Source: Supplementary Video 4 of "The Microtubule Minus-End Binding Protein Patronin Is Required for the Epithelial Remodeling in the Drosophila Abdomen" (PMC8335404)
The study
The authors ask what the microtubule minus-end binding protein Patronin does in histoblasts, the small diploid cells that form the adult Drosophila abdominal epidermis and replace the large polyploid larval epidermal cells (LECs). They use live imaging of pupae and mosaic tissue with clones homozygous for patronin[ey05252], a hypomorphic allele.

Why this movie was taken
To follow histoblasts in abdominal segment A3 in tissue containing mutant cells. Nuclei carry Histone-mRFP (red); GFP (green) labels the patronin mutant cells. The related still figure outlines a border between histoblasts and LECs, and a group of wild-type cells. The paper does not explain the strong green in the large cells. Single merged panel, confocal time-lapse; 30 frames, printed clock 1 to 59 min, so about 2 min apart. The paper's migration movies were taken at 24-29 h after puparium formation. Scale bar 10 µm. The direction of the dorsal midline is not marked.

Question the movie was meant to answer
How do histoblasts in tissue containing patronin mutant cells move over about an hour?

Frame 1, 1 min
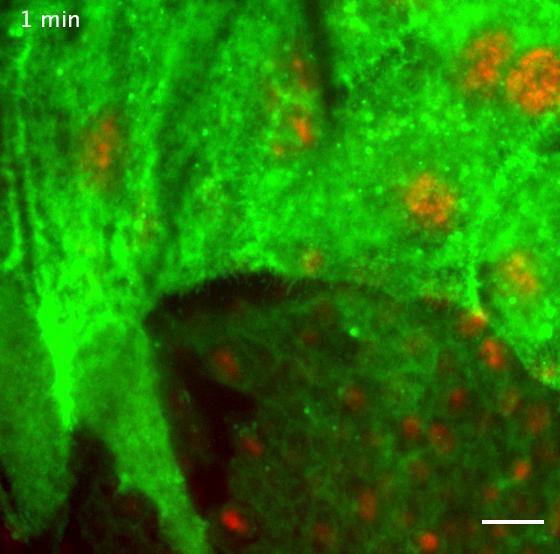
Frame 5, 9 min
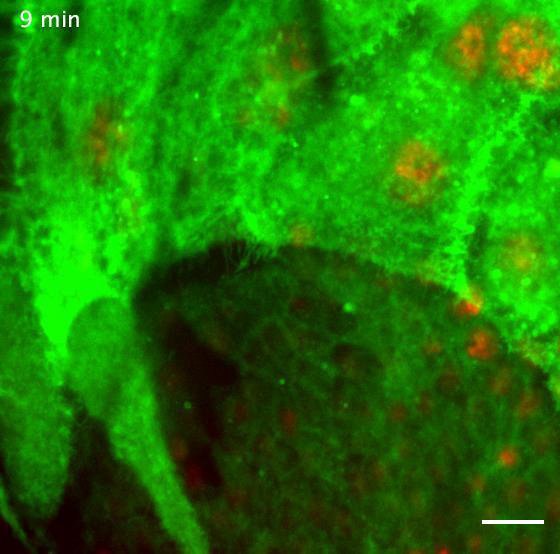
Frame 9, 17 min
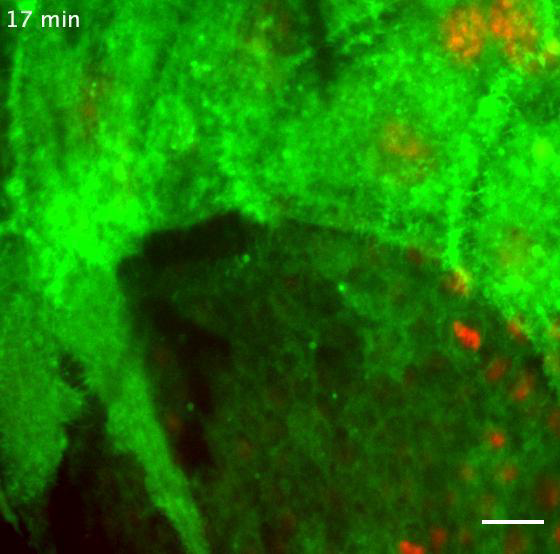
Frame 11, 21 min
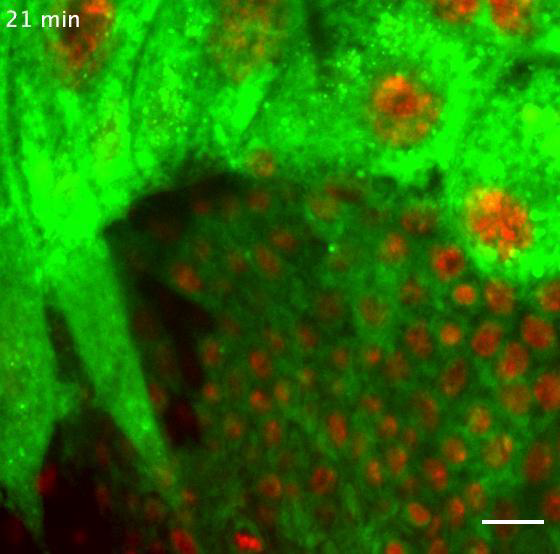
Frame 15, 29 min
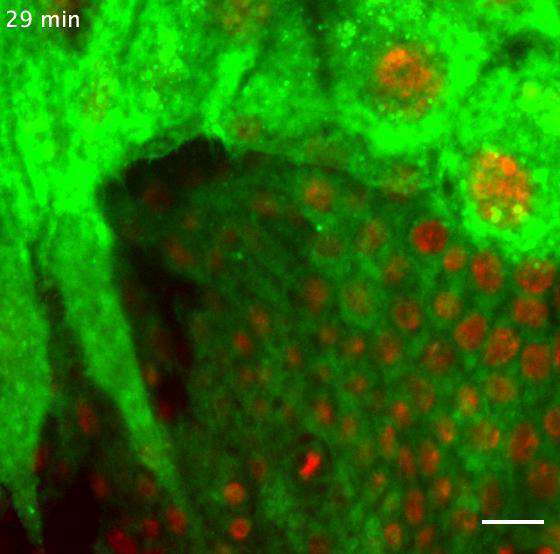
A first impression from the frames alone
The border tilts because the front over GFP-negative cells advances further. The border starts as a shallow arch and ends as a steep diagonal. The LEC edge over the GFP-poor wedge recedes roughly 37-40 µm, while the central border facing GFP-positive cells moves about 25-30 µm and the far side slows most. If the wedge is wild type, this is the direction expected if reduced Patronin slows front cells, even though nuclei deeper in the sheet show no lag. Position, curvature and resistance by one LEC are confounded with genotype, so this is only a lead.

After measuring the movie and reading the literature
Uneven front cannot be tied to clone genotype
In this one fly the front of the new abdominal skin does tilt, but sideways drift of the sheet and a faster left side, which includes mutant-marked cells, can produce a tilt of about that size, so the movie gives no good evidence that normal cells outrun patronin mutant cells.

The test this idea most needs could not be run. None of the tracked nuclei lies in the wild-type strip or wedge at the left front; the five GFP-low tracks sit far behind it. There is one mosaic nest and no control mosaic. What follows weighs the genotype reading without disproving it.

The first reader saw the border advance further over GFP-poor cells than over GFP-positive, patronin mutant cells. Supplementary Fig 3 confirms that the authors took the GFP-poor strip and wedge as wild type. The raw difference is real: the border rises 37-41 µm over the strip and 23-29 µm at the centre. The rest is overstated. The chord steepens from 14 to 21.5 degrees (peak 25), and the far GFP-positive side speeds up and totals 31 µm.

Two things distort a first-to-last comparison. Focus and position change between frames 9 and 10, and the traced edge jumps unevenly by 4-10 µm. The sheet also slides left as it moves dorsally, so an arched edge must appear to gain on its left limb and lose on its right.

Moving the border with the tissue tests how much tilt this explains. In frames 11-30 the chord starts at 17.8 degrees; drift predicts 23.1, drift plus the left-right speed gradient 26.9, and 22.7 is observed. In frames 1-9 the predictions are 11.1 and 12.9 against 15.4. Tissue motion can thus give a tilt of the right size, but the fit is loose in both directions.

The gradient is present among GFP-positive cells alone: 12 nuclei on the left move at 0.51 µm/min and 41 on the right at 0.40. Position predicts speed in 58 nuclei and GFP does not, though a simple correlation leans weakly the claimed way (p=0.057). Wild-type cells could still carry their neighbours along. In one wild-type nest, regional leading-cell speeds span 0.34-0.47 µm/min, but its front rotated by only 3-5 degrees, less than here.

The left edge also gains 1-4 µm over the tissue behind it in each of three intervals. The GFP-positive right flank gains as much in only one. LEC withdrawal could contribute, since LECs migrate and overlap their neighbours, but this is untested.

The paper reports slower, less straight migration in mutant tissue, calls the defect weak, and draws this border without comparing front position by genotype. I judge the tilt real, modest and probably ordinary; its cause is not shown, and one nest with wild-type cells on one flank cannot separate genotype from position.

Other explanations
1. Wild-type cells speed the left front, directly or by carrying neighbours (about 13%). For: the strip lies under the fast border, the residual is positive in 3 of 3 intervals, and mutant tissue is slower in the paper. Against: 12 GFP-positive nuclei on the left are as fast as the 5 GFP-low nuclei (0.49 +/- 0.14); the GFP-positive right flank also gains in frames 11-20; position and genotype coincide in N=1. Not excluded, because no wild-type front nucleus was tracked.
2. Local resistance by one bright LEC at the centre-right front (about 12%). For: it sits there from frame 10 to 30 beside the slowest columns. Against: this is where refocus and overlap corrupt the trace.
3. LEC withdrawal or overlap at the left corner (about 10%). For: the corner rises about 42 µm and the wild-type wedge about 33; LECs migrate and overlap neighbours. Untested without a membrane marker.

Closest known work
Nearest opened: PMC8335404 (source). Same tissue and allele; mutant tissue slower; border drawn but front position not compared by genotype.
PMC3314956 (opened, passages; Bischoff 2012): LECs move posteriorly, then dorsally from about 28 h APF, overlap neighbours, and altering them slows closure (32 to 23 µm/h). Same: front advance depends on LECs and tissue moves in changing directions. Differs: no patronin and no mosaic front shape.
Abstracts only: PMC8967408, PMC11472926, PMC4538364; none describes this tilt. Searches on Patronin/CAMSAP in mosaic migration found no such front comparison.
Left as new: only an uneven front measured in one nest, cause unresolved.

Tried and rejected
Phase correlation, whole-frame and patch, returned near-zero shifts and was not used. Dense flow gave no output. Replaced by cross-correlation patches (noisy, especially red-channel LECs) and nuclear tracking (frames 10-30 only). One script failed on syntax, rerun as a check. Video 1 front segmentation visibly failed, not used. Wedge thresholding gives a fluctuating area; its top edge is steadier. Withdrawn from the first draft: that tissue motion accounts for all the later tilt, and that the 5 GFP-low nuclei test the wild-type front; they lie elsewhere.

